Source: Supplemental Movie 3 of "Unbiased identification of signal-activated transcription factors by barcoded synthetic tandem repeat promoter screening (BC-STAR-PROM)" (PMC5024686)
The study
The authors built a library of barcoded synthetic promoters driving luciferase to find transcription factors that respond to a signal, and tested it with drugs that perturb the actin and tubulin cytoskeleton. They then used single-cell bioluminescence microscopy to follow the activity of one factor, serum response factor (SRF), in growing cells not treated with these drugs.

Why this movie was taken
To follow many individual cells for several days. The cells are 41-3T3, a stable NIH3T3 mouse fibroblast line with a single-copy transgene: a destabilized (short-lived) luciferase driven by a synthetic promoter of eight tandem repeats containing SRF-binding CArG boxes. Red is luciferase bioluminescence, reporting activity of this promoter; grey is bright field. Cells were seeded at low density (100,000 per 3.5-cm dish) in medium with 20% serum and luciferin. Single panel, 20x objective, one frame every 15 min (10 min exposure), starting 1 h after seeding, for about 75 h. No clock or scale bar is visible in the frames supplied.

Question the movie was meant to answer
How does SRF reporter activity in individual cells behave over time as the cells grow and divide?

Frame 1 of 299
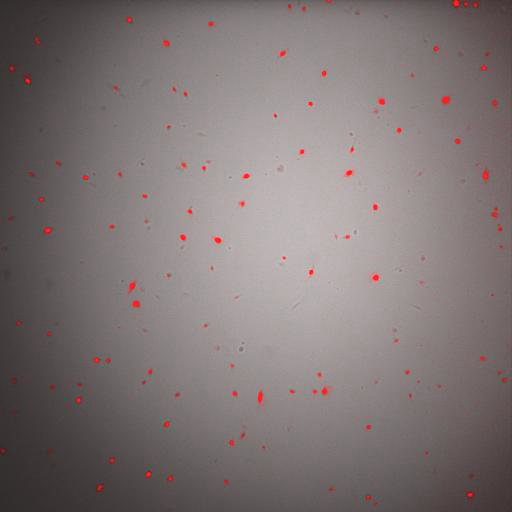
These mouse fibroblasts each carry one copy of a promoter built from CArG boxes, so their luciferase output depends on SRF. From other work, SRF is tuned by two inputs: serum activates Rho, which drives actin polymerisation and frees the coactivator MRTF from G-actin to enter the nucleus, while growth factor-ERK signalling acts through TCF cofactors. This CArG-only promoter probably listens mainly to the actin-MRTF branch. Because the luciferase is short-lived, light should follow promoter activity with a lag of perhaps an hour or more, letting the movie ask whether SRF activity stays steady, drifts or pulses as cells spread, move and divide.

About an hour after plating in 20% serum, the fibroblasts sit mostly as isolated, compact bodies, still rounded from detachment; a few are elongated, probably starting to spread. Many already emit light, so the promoter is active in them, perhaps driven by serum and new adhesion, or partly by luciferase carried over from before seeding. Output differs widely between neighbours: some cells are intense, others faint, and some bright-field bodies show no detectable signal. As the transgene is single-copy in a stable line, this spread more likely reflects differing cell state than gene dosage, though some dark bodies may be dead cells or debris.

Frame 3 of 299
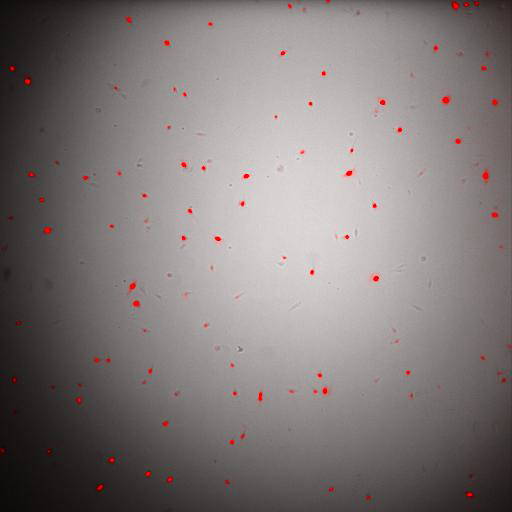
The fibroblasts are beginning to attach and spread, while SRF reporter output stays much as it was: over half an hour most luminous cells keep their places, and the bright ones remain bright beside faint neighbours. This suggests that the differences between cells are more than momentary noise, although luciferase lingering in the cells would smooth out any faster change in the promoter.

Several non-luminous cells change shape. One beside a bright cell near the middle of the field goes from a compact body to a spindle, probably as new adhesions let its actin cytoskeleton push the edges outward. So at least some of the dark bodies I suggested might be dead are living cells with low reporter activity, and spreading alone does not immediately bring detectable light.

A few cells dim and others brighten, but these changes are too brief to call pulses. The overall contrast also shifts after the first image, so the loss of the faintest signals cannot be read as promoter shutdown.

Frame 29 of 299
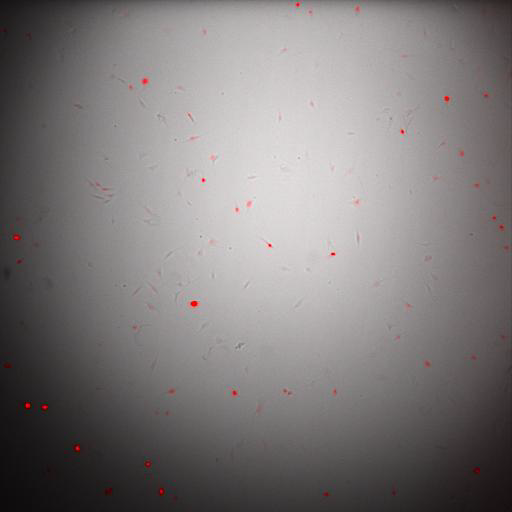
SRF reporter activity comes in bursts: individual fibroblasts switch up and down within hours, out of step with one another, while the population as a whole quietens by about 8 h after seeding. In the lower right quadrant, one faint cell flares within an hour and is almost dark about two hours later; its neighbour dims, peaks later and then fades. The cell that is now brightest rose from a faint state and has stayed high for several hours. So the early differences between neighbours were not fixed.

Meanwhile, most fibroblasts have spread into thin spindles, many with little light. Adhesion and fresh serum probably gave a transient actin-MRTF stimulus, after which actin feedback or MRTF export lowered SRF activity. The short-lived luciferase lets those declines show. Spreading also dilutes light over a larger area, and luciferin supply may fall, but neither readily explains asynchronous rises.

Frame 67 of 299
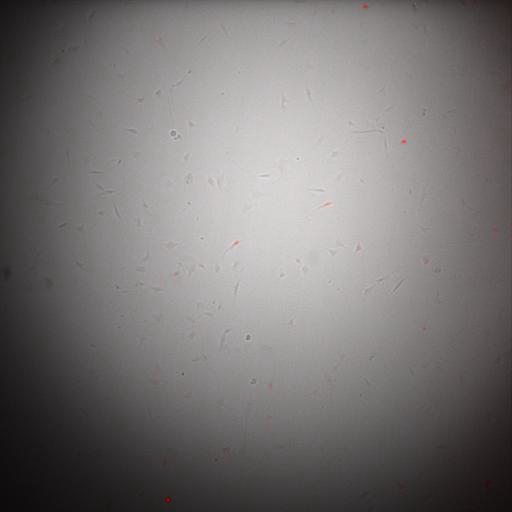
SRF reporter activity falls to a low baseline by about 17.5 h after seeding, broken by sparse bursts in single cells. Most of the decline comes before about 14 h. Many spread fibroblasts remain on the dish while their light disappears, so cell loss cannot account for it. Adaptation to plating fits: in other work SRF induces actin genes, and the extra G-actin can recapture MRTF. That loop is not seen here, and falling luciferin could add to the dimming.

The decline is not synchronous. A cell near the centre stays intense until about 13.5 h and dims by 15 h, then brightens again as a spindle around 16-17 h, some 4.5 h after its previous peak, so one cell can fire repeatedly. Another spindle nearby lights up from about 15.5 h, and a cell farther right only at the end.

The earlier brightest cell divides while luminous: between 8.75 and 9 h its single intense body becomes two adjacent lit daughters that move apart. One dims first, partly recovers by about 12 h while its sister fades, and both are faint by about 13 h. The daughters therefore inherit light, probably with luciferase from the mother, but soon behave independently.

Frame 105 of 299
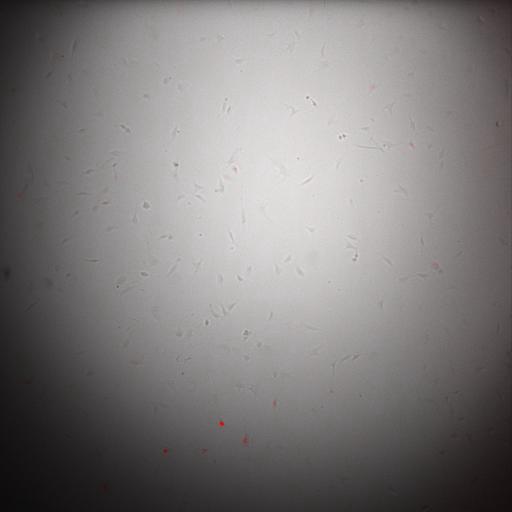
SRF reporter activity now sits in a low, pulsatile regime: most fibroblasts stay dark while a few at a time switch on, as expected after adaptation to plating. The two luminous spindles near the centre are nearly dark by 19 h. The bright cell to their right fades over several hours. Another cell above it, weakly lit at 18.5-20 h, fades and then flares again at about 25.5 h, so bursts recur in the same cell. A cell near the lower edge stays lit for roughly 8 h, so episode length varies.

After about 24 h, several neighbouring cells in the lower field brighten to different degrees. They may be related or share local conditions, although weak light is easier to see there than over the bright centre. Renewed strong output argues against luciferin loss as the sole cause of the earlier decline.

Dark cells round up and split into doublets, for example left of the upper centre at about 25.25 h and toward the upper right by 26.75 h. Mitosis itself is therefore not accompanied by a detectable SRF burst in these cells. Their daughters have been followed for less than 2 h, too short to say whether division leads to one later.

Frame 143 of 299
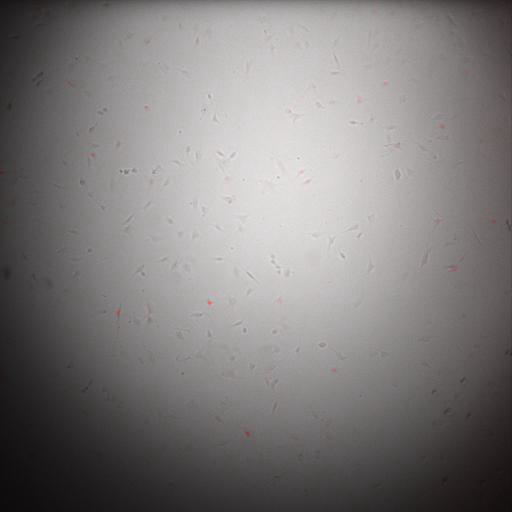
SRF reporter bursts begin to follow cell division, with a delay of about 5 h. The dark cell that divided left of the upper centre at 25.25 h leaves two separating spindles, and one lights at 30 h, peaks at about 30.75 h and fades by 32.5 h. In the upper field, a pair born by 26.75 h re-spreads in the dark and both daughters light at about 32.5-33 h. A second pair nearby divides at 28.25 h; one daughter lights at 33.25 h, while its sister flickers weakly from about 31 h and again near 36 h. The lag is far longer than rounding or re-spreading, which take an hour or so, and longer than luciferase should need to report the promoter. That points to early G1, when daughters may be rebuilding their actin cytoskeleton and releasing MRTF, though neither was imaged.

The response is incomplete: often only one sister lights, and many daughters stay dark or too weak to see. Left of centre, a compact pair seen at 33 h has become two spread, separating cells by 36.5 h without light, but they are less than 5 h old. Lit cells are now more scattered across the dish than in the earlier lower-field cluster, and the number of cells is rising.

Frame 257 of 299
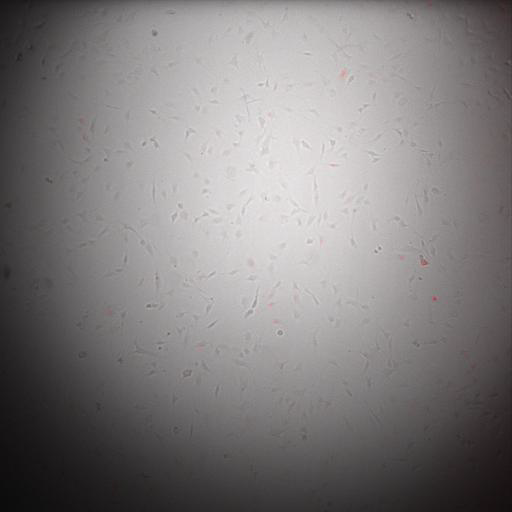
SRF reporter bursts keep following divisions as the fibroblasts multiply. Dark cells split at 37.75 h and 43 h, and a daughter of the first lights at 43.25 h and cells of the second pair from about 46.75-47.5 h. Further divisions at 46 h and 47.5 h are followed by light near 51.75 h and 53.25 h. Lags of about 4-6 h after birth suggest a phase of early G1 in which the promoter becomes active, perhaps through actin-MRTF recovery. The burst may also repeat without another division: a spindle lit at 37.5-40 h goes dark and fires again at 43.75-45.75 h.

Activity across the dish rises and falls in this interval. Detectably lit cells increase from roughly 18 at 36.5 h to about 25-28 between 43 and 53 h, then drop to about 12 at 61 h and 16 at 65 h, while cells in the central region nearly double. So the lit fraction falls by about half. Crowding, serum depletion, actin feedback or declining luciferin could contribute.

The strongest light now comes from two compact cells at right. The brighter has been rounded since at least 42 h and continuously lit since about 46 h, so it is not a typical pulse; it may be arrested or damaged but is evidently still making light, so luciferin is not exhausted.

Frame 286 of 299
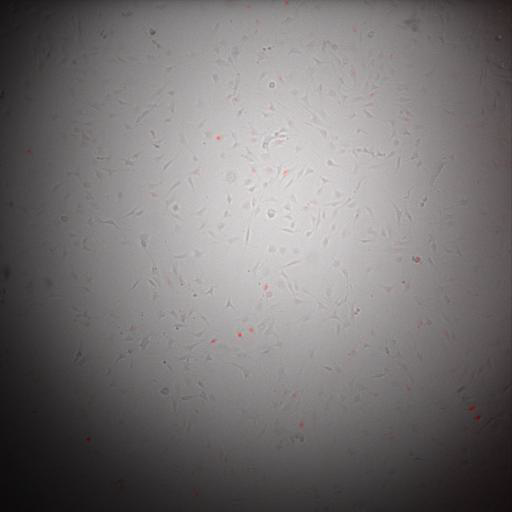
SRF reporter activity remains pulsatile in the denser culture, and some bursts again follow division. In the upper centre, a cell had divided in the dark at 61 h; a spindle that is probably one daughter lights at about 65.5 h and is intense at 66.3 h. Its light drops by more than half within half an hour, then lingers weakly until about 69 h as it migrates. Below the centre, cells near the site of a doublet at about 63 h light from 68 h, and two remain luminous together, as sisters might, although kinship is not proven.

Other bursts are short and have no visible division just before them. One cell brightens to a peak at 69 h and fades by 71 h. A third, among two crossing spindles that had been spread for at least 2 h, goes from faint at 68.5 h to intense at 69.8 h and is dim by 71 h. So recent division is not the only setting for a burst. Declines within an hour or so fit rapid luciferase turnover.

Of the two intense cells at right, one is lost by 66.3 h; the long-lit rounded one stays bright until about 70 h and then weakens. By 72 h more cells are lit than at 65 h, so the fall in active fraction was not a lasting shutdown. One dark cell near the centre stays rounded for over 3 h, unusually long for mitosis, so it may be arrested or dying.

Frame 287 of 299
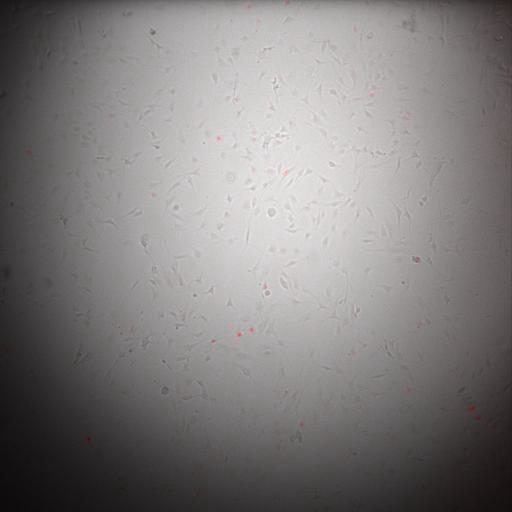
Fibroblasts are still dividing at about 72.5 h, and at least one does so with no detectable SRF burst at mitosis itself. In the upper centre, a compact, rounded cell gives way within 15 min to an elongated, two-part body, most likely two daughters separating after cytokinesis and starting to re-spread. Neither shows clear light of its own; the faint signal beside it probably belongs to a neighbour. Since earlier daughters lit up about 4-6 h after birth, darkness at this moment is expected and says nothing about a later response. Frames 15 min apart do not resolve the furrow, so a single cell re-spreading remains possible. Below the centre, another cell has become rounder and more sharply outlined, perhaps entering mitosis, next to a luminous neighbour.

SRF reporter output changes little: nearly all the bright cells keep their places. The bright upper-centre cell looks somewhat weaker, but a single interval cannot establish a decline. Rounding and re-spreading thus remodel cell shape, and presumably actin, faster than this reporter can follow.

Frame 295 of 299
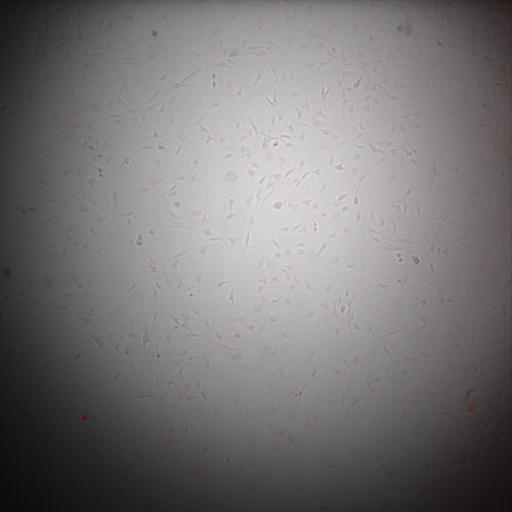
Fibroblasts are still dividing at 72.5-74.5 h, and again the cells are dark as they divide. In the central region, at least three compact, dark cells give way to doublets within 15-30 min, and some daughters start to spread and move apart. The timing fits cytokinesis followed by re-adhesion. With the lag of about 4-6 h seen in earlier daughters, these have not yet reached the age at which a burst would be expected. By contrast, another rounded cell near the centre stays round for the full 2 h, as it has since about 69 h, so it is more likely arrested, dying or poorly attached than in normal mitosis. The sharply outlined cell below the centre also gives way to elongated bodies, supporting my earlier guess that it was entering mitosis.

SRF reporter activity meanwhile turns over in other cells. The bright cell left of the upper centre fades within about 45 min to 1 h, and the one nearer the centre over about 2 h. Light at lower right falls almost to nothing by 73.25 h and returns by 74.25 h. Near the lower left edge, a weakly lit cell fades and a different one nearby rises from dark at 73 h to intense by 74.5 h. Strong output this late argues against luciferin exhaustion.

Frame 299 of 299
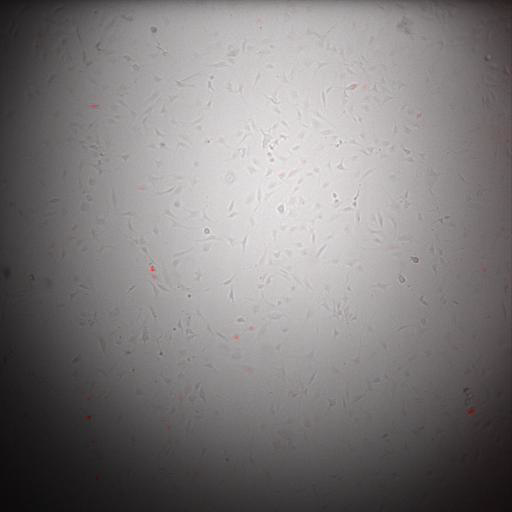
Fibroblasts are still cycling at about 75 h. Right of centre, two neighbouring spread cells round up within 15-30 min, and by 75.25 h each gives way to a doublet that begins to spread. Two other compact dark cells, one above the centre and one to its right, become doublets by 75.5 h, while another retracts and rounds, probably entering mitosis. None lights as it divides, but the movie ends before these daughters reach the age of 4-6 h at which earlier ones lit. The cell rounded near the centre has now stayed so for more than 6 h, supporting arrest, damage or poor attachment.

SRF reporter activity rises elsewhere, and one rise again fits the post-division delay: left of centre, a cell at the site of a division at 70 h is faintly lit at 74.5 h and intense by 75.5 h. It is probably a daughter, though neighbours crowd it. An elongated cell at upper left also lights up from about 75 h, with no visible division before it. The intense cell at lower left dips and partly recovers, while light at lower right persists. The promoter remains inducible three days on. Its bursts are asynchronous across the dish, partly because divisions are, and vary in strength and length. Actin-MRTF recovery in early G1 could underlie them, but the movie does not test it.

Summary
SRF drives the CArG-box promoter. In other work, serum and adhesion activate SRF through Rho, actin and MRTF, with a second, ERK-TCF input. Because the luciferase is short-lived, its light follows promoter activity with a lag.

At 1 h after seeding, many compact fibroblasts emitted light, at very different intensities. They spread into spindles by about 8 h while the population dimmed, and most of that decline came before 14 h. By 17.5 h many attached cells were dark, so cell loss cannot explain the fall; adaptation to plating and serum probably does. From then on a few cells at a time lit up and faded, in episodes of about an hour to several hours. From about 30 h some of these bursts could be traced to a division 4-6 h earlier, in one or both daughters, while the dividing cells themselves were mostly dark. A few cells fired again about 4-6 h after a first burst. Lit cells were most numerous at 43-53 h, fell by 61 h and recovered by 70 h, while cells in the central region nearly doubled between 36.5 and 65 h. Actin-MRTF recovery in early G1 could produce the post-division bursts, but actin and MRTF were not imaged.

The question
Answered in outline. SRF reporter activity is not steady: after a high start it falls to a low level broken by bursts, and some recur after division with a delay. Frames 1, 29 and 67 show the decline; the interval to frame 143 gives the clearest division-to-burst sequences, with more before frames 257, 286 and 299. Of 36 strong bursts traced back between about 23 and 63 h, 8 had a detected division 3.5-6 h earlier, against about 2 expected for unlit cells traced the same way, and none had one in the preceding 2.5 h. That window was chosen after seeing examples, and crowding loses many tracks. The link is not strict: many daughters show no detectable light, and some bursts have no visible division before them. The divisions at frames 287-299 come too late to follow. Bright background may hide weak light, and falling luciferin, cell shape and the changed contrast after frame 1 limit comparisons of brightness.

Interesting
1. The burst comes about 5 h after division, well after re-spreading, whereas SRF activation peaks about 30 min after serum in resting fibroblasts (PMC4018493). Early G1 may provide a separate trigger, such as slow rebuilding of the actin cytoskeleton. Moderately sure of the delay; the cause is a guess. In the companion movies, control-siRNA cells keep lighting up while MRTF-A/B-depleted cells rarely do after the first day, which fits MRTF, although their display settings differ. Test: image MRTF, F-actin and the reporter from mitosis through G1.

2. Sisters often differ. The pair born at about 9 h inherited light but faded at different times, and later one sister often lit alone, though two pairs lit together. Unequal adhesion or actin state may decide. Low to moderate confidence. Test: track lineages with a nuclear marker and compare sisters with unrelated neighbours.

3. Many fibroblasts divide without a detectable burst, so strong reporter output seems unnecessary in every cycle. This does not mean SRF is dispensable: mouse fibroblasts lacking both MRTFs or SRF proliferate very slowly (PMC12813672), so undetected basal activity may matter. Test: combine a cell-cycle reporter with SRF or MRTF inhibition.

